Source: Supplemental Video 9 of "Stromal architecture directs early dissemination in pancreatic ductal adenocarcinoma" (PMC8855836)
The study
The authors image collagen fibres and carcinoma cells in mouse and human pancreatic tissue, and build microtissues in vitro to study how carcinoma cells behave where an epithelial structure meets collagen. They also test the role of focal adhesion kinase (FAK), a kinase involved in mechanotransduction.

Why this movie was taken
It is the FAK inhibitor (FAKi) condition; a separate movie shows the control. Primary carcinoma cells from KPCT mice (mutant Kras and p53, tdTomato reporter) were coated onto a Matrigel droplet, cultured into a microtissue and embedded in a collagen matrix. Red is tdTomato in the carcinoma cells, by multiphoton excitation. Fibrillar collagen is shown by label-free second harmonic generation; the caption calls it cyan, but it looks grey to white in this file. Single panel, one frame every 10 min for about 10 h (60 frames). The day after embedding, the inhibitor dose and the scale are not stated for this movie, and no clock is printed.

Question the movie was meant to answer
With FAK inhibited, what do the carcinoma cells and the microtissue outline do over time in the surrounding collagen?

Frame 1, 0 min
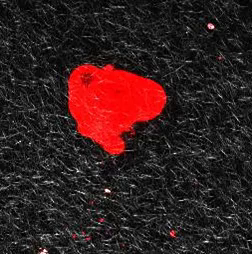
Pancreatic carcinoma cells form a cohesive epithelial microtissue here, wrapped around a Matrigel droplet and facing a fibrillar collagen gel that stands in for tumour stroma. In such cells, integrins bind collagen, and FAK, recruited to the adhesions with Src, couples that grip to adhesion turnover, protrusion and actomyosin traction. In other collagen gels, carcinoma cells use this machinery to pull fibres into alignment, then move out along them. With FAK inhibited, the movie asks whether cells still protrude, leave or reshape the tissue edge; the control needed for comparison is a separate movie.

At the start the tissue is intact and not invading in an obvious way: tdTomato fills one compact mass with a mostly smooth border, which suggests that cell–cell cohesion is holding. The blunt lobe at its lower end, the small bump on the opposite edge and the ragged notch could be early collective budding or simply the shape left by casting; one frame cannot decide. The collagen is a mesh of short fibres without clear radial bundles at the border, so there is little sign of strong, organised pulling yet. The tdTomato is too saturated to separate individual cells, and the small distant tdTomato-positive bodies may be shed cells or fragments.

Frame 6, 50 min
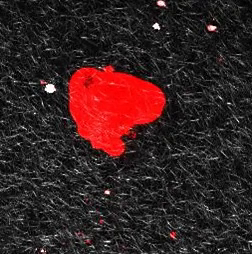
The carcinoma cells stay together as one epithelial mass. No cell can be followed leaving it, and no thin protrusion reaches into the collagen in these 50 min. The blunt lobe and the opposite bump hardly lengthen, so they look more like features already present than fast-growing invasive buds.

Two local changes stand out. On the flank beside the lobe, a shallow hollow fills and the border bulges into a small shoulder. A few cells there are probably spreading or rearranging while still attached to their neighbours. FAK inhibition need not stop this, since integrins can still bind and actomyosin can still contract. Beneath the edge that bears the bump, a tdTomato-poor pocket loses roughly 40% of its area. It could be a lumen or a patch of the Matrigel core that cells are covering, or a gap leaving the focal plane. The fibre pattern across the whole gel also changes most in the first 20 min, so part of both changes may be a focus shift.

The collagen shows no new radial bundles, so there is still no sign of strong, organised pulling. The very bright bodies appear abruptly away from the tissue and signal in both channels, which suggests autofluorescent debris or dying cells rather than invading carcinoma cells.

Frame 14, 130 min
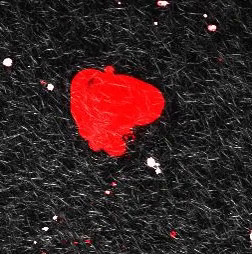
The carcinoma cells still hold together as one tissue, and the change is at its edge: the border is becoming knobbly rather than sprouting. Over these 80 min the shoulder beside the lobe rounds up and a small cleft gradually deepens between them, while the lobe tip stays in place. Attached cells are probably rounding or rearranging in small groups, with local actomyosin tension shaping the cleft. Because the shoulder persists and sharpens gradually, real remodelling is now more likely than a brief focus change.

The bump on the opposite edge stands out more, but mainly because the border beside it has receded slightly; its tip has barely advanced. The tissue may be compacting a little, although slow focus drift could do the same. In the ragged notch, small tdTomato-positive pieces shift and bridge without moving away, so they could be loosely attached cells or blebs.

No cell can be followed into the collagen, and no radial fibre bundles form. Without the control, this cannot be credited to FAK inhibition.

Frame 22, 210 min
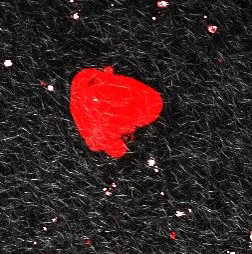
The carcinoma cells remain cohesive, and the edge near the lobe is settling rather than budding. The cleft between the shoulder and the lobe becomes shallower over these 80 min, reversing its earlier deepening. Cells there probably respread or slide back against one another, with cell–cell adhesion and cortical tension evening out the contour. The opposite bump looks blunter mainly because the border on one side of it rises, while its own tip stays where it was; the lobe tip does not advance beyond the drift of the whole field.

The largest shift is at the blunt far end, which withdraws by about 2% of the tissue's width relative to the gel, while the flank on the shoulder side holds its place. That fits weak compaction, though a focus change could do the same. The collagen beside the tissue forms no radial bundles, so strong, organised traction remains unseen, whether or not FAK inhibition is the reason.

Below the lobe, a tdTomato-positive pair with very bright cores breaks into smaller pieces, probably dying cells or debris. Another bright body appears abruptly in the gel, then mostly disappears as one shows up farther out; none can be traced from the tissue, so this is not evidence of invasion.

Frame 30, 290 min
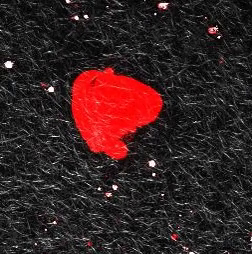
The carcinoma cells hold together while the tissue tightens faster than before: its width falls by about 3% and its area by about 2% over these 80 min. Most of this comes from the blunt far end, which withdraws a further 2% of the width relative to the gel; the flank on the shoulder side draws in less. This fits slow compaction by cell–cell adhesion and cortical actomyosin tension, though a focus change could look similar. The lobe stays blunt and its tip gains almost nothing, so it is not behaving like an advancing invasive strand.

Inside the tissue, the tdTomato-poor pocket is now a small slit. In the ragged notch, the small tdTomato-positive pieces dim and lose their outlines without moving into the gel. They could be retracting or dying fragments, or be leaving the focal plane.

Individual collagen fibres, including one at the lobe's edge, keep nearly the same position and angle once the field's drift is removed. The cells are therefore not visibly reeling in fibres there, even as their own border withdraws. Weak traction is expected if FAK inhibition impairs adhesion turnover and force transmission, but that link needs the control.

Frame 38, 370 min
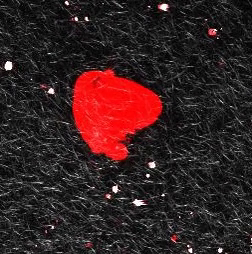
The carcinoma cells stay cohesive and the tissue is nearly static, with slow tightening still the best reading of its outline. The flank on the shoulder side draws in a little more, by about 1% of the width, while the blunt far end has stopped withdrawing. The lobe tip moves slightly less than the drifting gel, so relative to the collagen it has stalled or barely retracted. Cell–cell adhesion and cortical tension could produce this without strong traction on the matrix, though a small focus change could too.

The opposite bump keeps its tip in place relative to the gel but stands out less, because tissue fills the dip on one side of it. It is being absorbed into the border rather than growing as a bud or pulling back. In the ragged notch, faint tdTomato-positive pieces persist and flicker, so their earlier dimming was not steady loss; they neither join a strand nor enter the gel. The tdTomato-poor pocket reaches its smallest size near 330 min and is starting to widen again.

Farther out, a very bright, streaked body appears within about 10 min with no path from the tissue, so it is probably floating debris or a dying cell. The collagen still forms no radial bundles at the border. Limited protrusion and pulling fit FAK inhibition, but cannot prove it.

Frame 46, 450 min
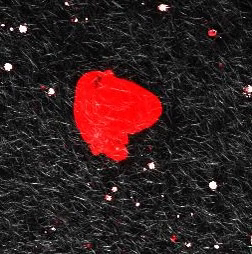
The carcinoma cells now close part of the ragged notch. From about 400 min tdTomato-positive tissue bridges its jagged inner side and encloses a small dark gap; after about 420 min the gap fills, leaving a cleaner corner and a broader neck on the lobe. Cells there probably join or spread along their neighbours, with cell–cell adhesion and actomyosin tension smoothing the gap. This needs little collagen grip, so FAK inhibition need not block it. Tissue moving into focus could look similar, but the surrounding fibre pattern is unusually steady in this interval, which makes that less likely. The pieces seen in the notch before were then probably parts of living cells rather than only debris.

A faint tdTomato-positive fleck also appears just outside the notch, but no path from the tissue can be followed, so it is not clear escape.

The shoulder stands out slightly more from the lobe, the flank above draws in a little, and the lobe tip gains little beyond drift. The tdTomato-poor pocket widens from a slit to a larger gap, reversing its earlier shrinkage, so it had not sealed for good. Without radial collagen bundles, this looks like local remodelling rather than outward invasion.

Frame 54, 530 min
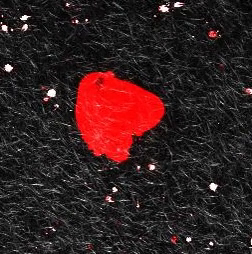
The carcinoma cells remain one cohesive tissue and keep filling the notch. Between about 480 and 510 min the neck of the lobe spreads outward by about 5% of the tissue's width relative to the gel, the fastest edge advance so far. It advances as a broad, blunt front still joined to the mass, so cells there are probably spreading along the flank together rather than sending out a strand. After about 500 min a small knob rises on the main body's side, leaving a narrow cleft in the corner against the lobe. Attached cells are probably rounding up or spreading from the flank, so the corner roughens while the notch as a whole stays filled. The fleck seen outside the notch is gone within 10 min, so it was probably not an escaping cell.

The flank on the shoulder side draws in while the blunt far end advances by a similar small amount, beyond the gel's drift, and the tissue stops narrowing. That looks less like simple compaction than cells slowly shifting within the tissue, or a changing focal section. The lobe tip does not advance relative to the gel.

Collagen fibres at the lobe hold their positions and no radial bundles form, so cell rearrangement continues without visible strong traction. This is compatible with FAK inhibition, but not proof. Bright fragments appearing abruptly beside the flank have no path from the tissue, suggesting debris or dying cells.

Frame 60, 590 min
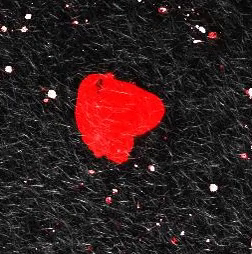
The carcinoma cells close the last cleft in the notch and end the movie as one cohesive, non-invading tissue. By 540 min the narrow cleft beside the small knob fills with tdTomato-positive tissue, leaving a smooth corner that persists to the end. Neighbouring cells probably spread along or rejoin one another, with cadherin adhesion and cortical tension smoothing the gap, though tissue moving into focus could contribute. The knob and its cleft last only about half an hour, so this looks like brief edge remodelling rather than budding.

The lobe tip and opposite bump move little beyond the gel's drift. A tdTomato-positive fleck beside the blunt far end lasts only one frame. From about 550 min a body with a bright two-channel core appears below the shoulder with no path from the tissue and stays put, so it is probably debris or a dying cell; neither shows migration.

Over about 10 h, the cells rearrange but send out no sustained strand, build no radial collagen bundles and do not visibly draw the gel inward. In the untreated control movie, cells separate from the tissue within about 2 h and the collagen converges on the edge they leave. The contrast fits FAK inhibition weakening the coupling between adhesion, traction and protrusion while sparing cell–cell cohesion. It compares one microtissue with another that was already sprouting when its movie began.

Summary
Pancreatic carcinoma cells form a cohesive microtissue in fibrillar collagen. Cadherin junctions and cortical actomyosin probably hold it together, while integrin adhesions, normally coupled to traction and protrusion through FAK, link it to the matrix. With FAK inhibited, the cells stay together and remodel mainly at the edge. A shoulder rises beside the blunt lobe in the first hour; its cleft deepens by 130 min, shallows by 210 min, and then changes little. Relative to the gel, the shoulder-side flank draws in slowly throughout, and the blunt far end withdraws between about 130 and 290 min, so by 450 min the tissue is nearly a tenth narrower and its area about 7% smaller, with little change in length. The far end then re-advances slightly. The opposite bump keeps its tip in place but is absorbed as the border beside it rises. The ragged notch fills from about 400 min, its neck spreads outward near 500 min, and a small corner cleft opens at about 510–530 min and closes by 540 min. The lobe tip gains almost nothing on the gel, and no radial collagen bundles appear.

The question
This movie answers the descriptive question fairly clearly: over about 10 h no cell can be followed into the collagen and no strand is sustained, although the outline changes (compare 0, 130, 290, 450 and 590 min). After drift is removed, the gel around the tissue moves by well under 1% of the field and not inward, so strong traction is not seen. In the control movie, cells leave within about 2 h, become elongated and roam the gel, while nearby collagen is drawn several times farther, toward the edge that releases cells. The pair therefore supports FAK inhibition limiting escape and matrix pulling while sparing cohesion; in squamous carcinoma spheroids, too, FAK inhibition reduced collective invasion into collagen [PMC7764466]. It is not proof: each condition is one microtissue, the control already had protruding cells at its first frame, and an untreated day-0 microtissue from the same study is also described as stable. Dose and scale are not stated, and saturated tdTomato could hide fine protrusions or escape elsewhere.

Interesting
1. The tissue border withdraws, and the notch fills, without the collagen moving: even fibres seen across the tissue, probably lying above or below it, travel only with the gel. Even compact epithelial spheroids can displace collagen [PMC11078555], so cells may be slipping on or detached from the matrix here. Confidence is moderate, because out-of-plane motion is not measured. Traction microscopy with adhesion markers, with and without inhibitor, would test it.

2. A tdTomato-poor pocket beneath the bump-bearing edge shrinks from a broad patch at 0 min to a slit near 330 min, then widens again to roughly half its starting area by the end, while shifting inward. The reversal argues against simple permanent closure. It could be a lumen or Matrigel pocket being remodelled, or a gap moving through focus. Confidence is low to moderate; labelled laminin, an apical marker and z-stacks would distinguish these.

3. Bright two-channel bodies rise from about 2 at the start to about 15 by 160–200 min, dip, then reach 15–19 in the last 50 min, often without a visible path from the tissue. They could be dying cells, debris, drug precipitate or light damage. The increase is clear, but its cause is not. Cell-death dyes, spectral imaging, and cell-free and unilluminated gels would separate these.

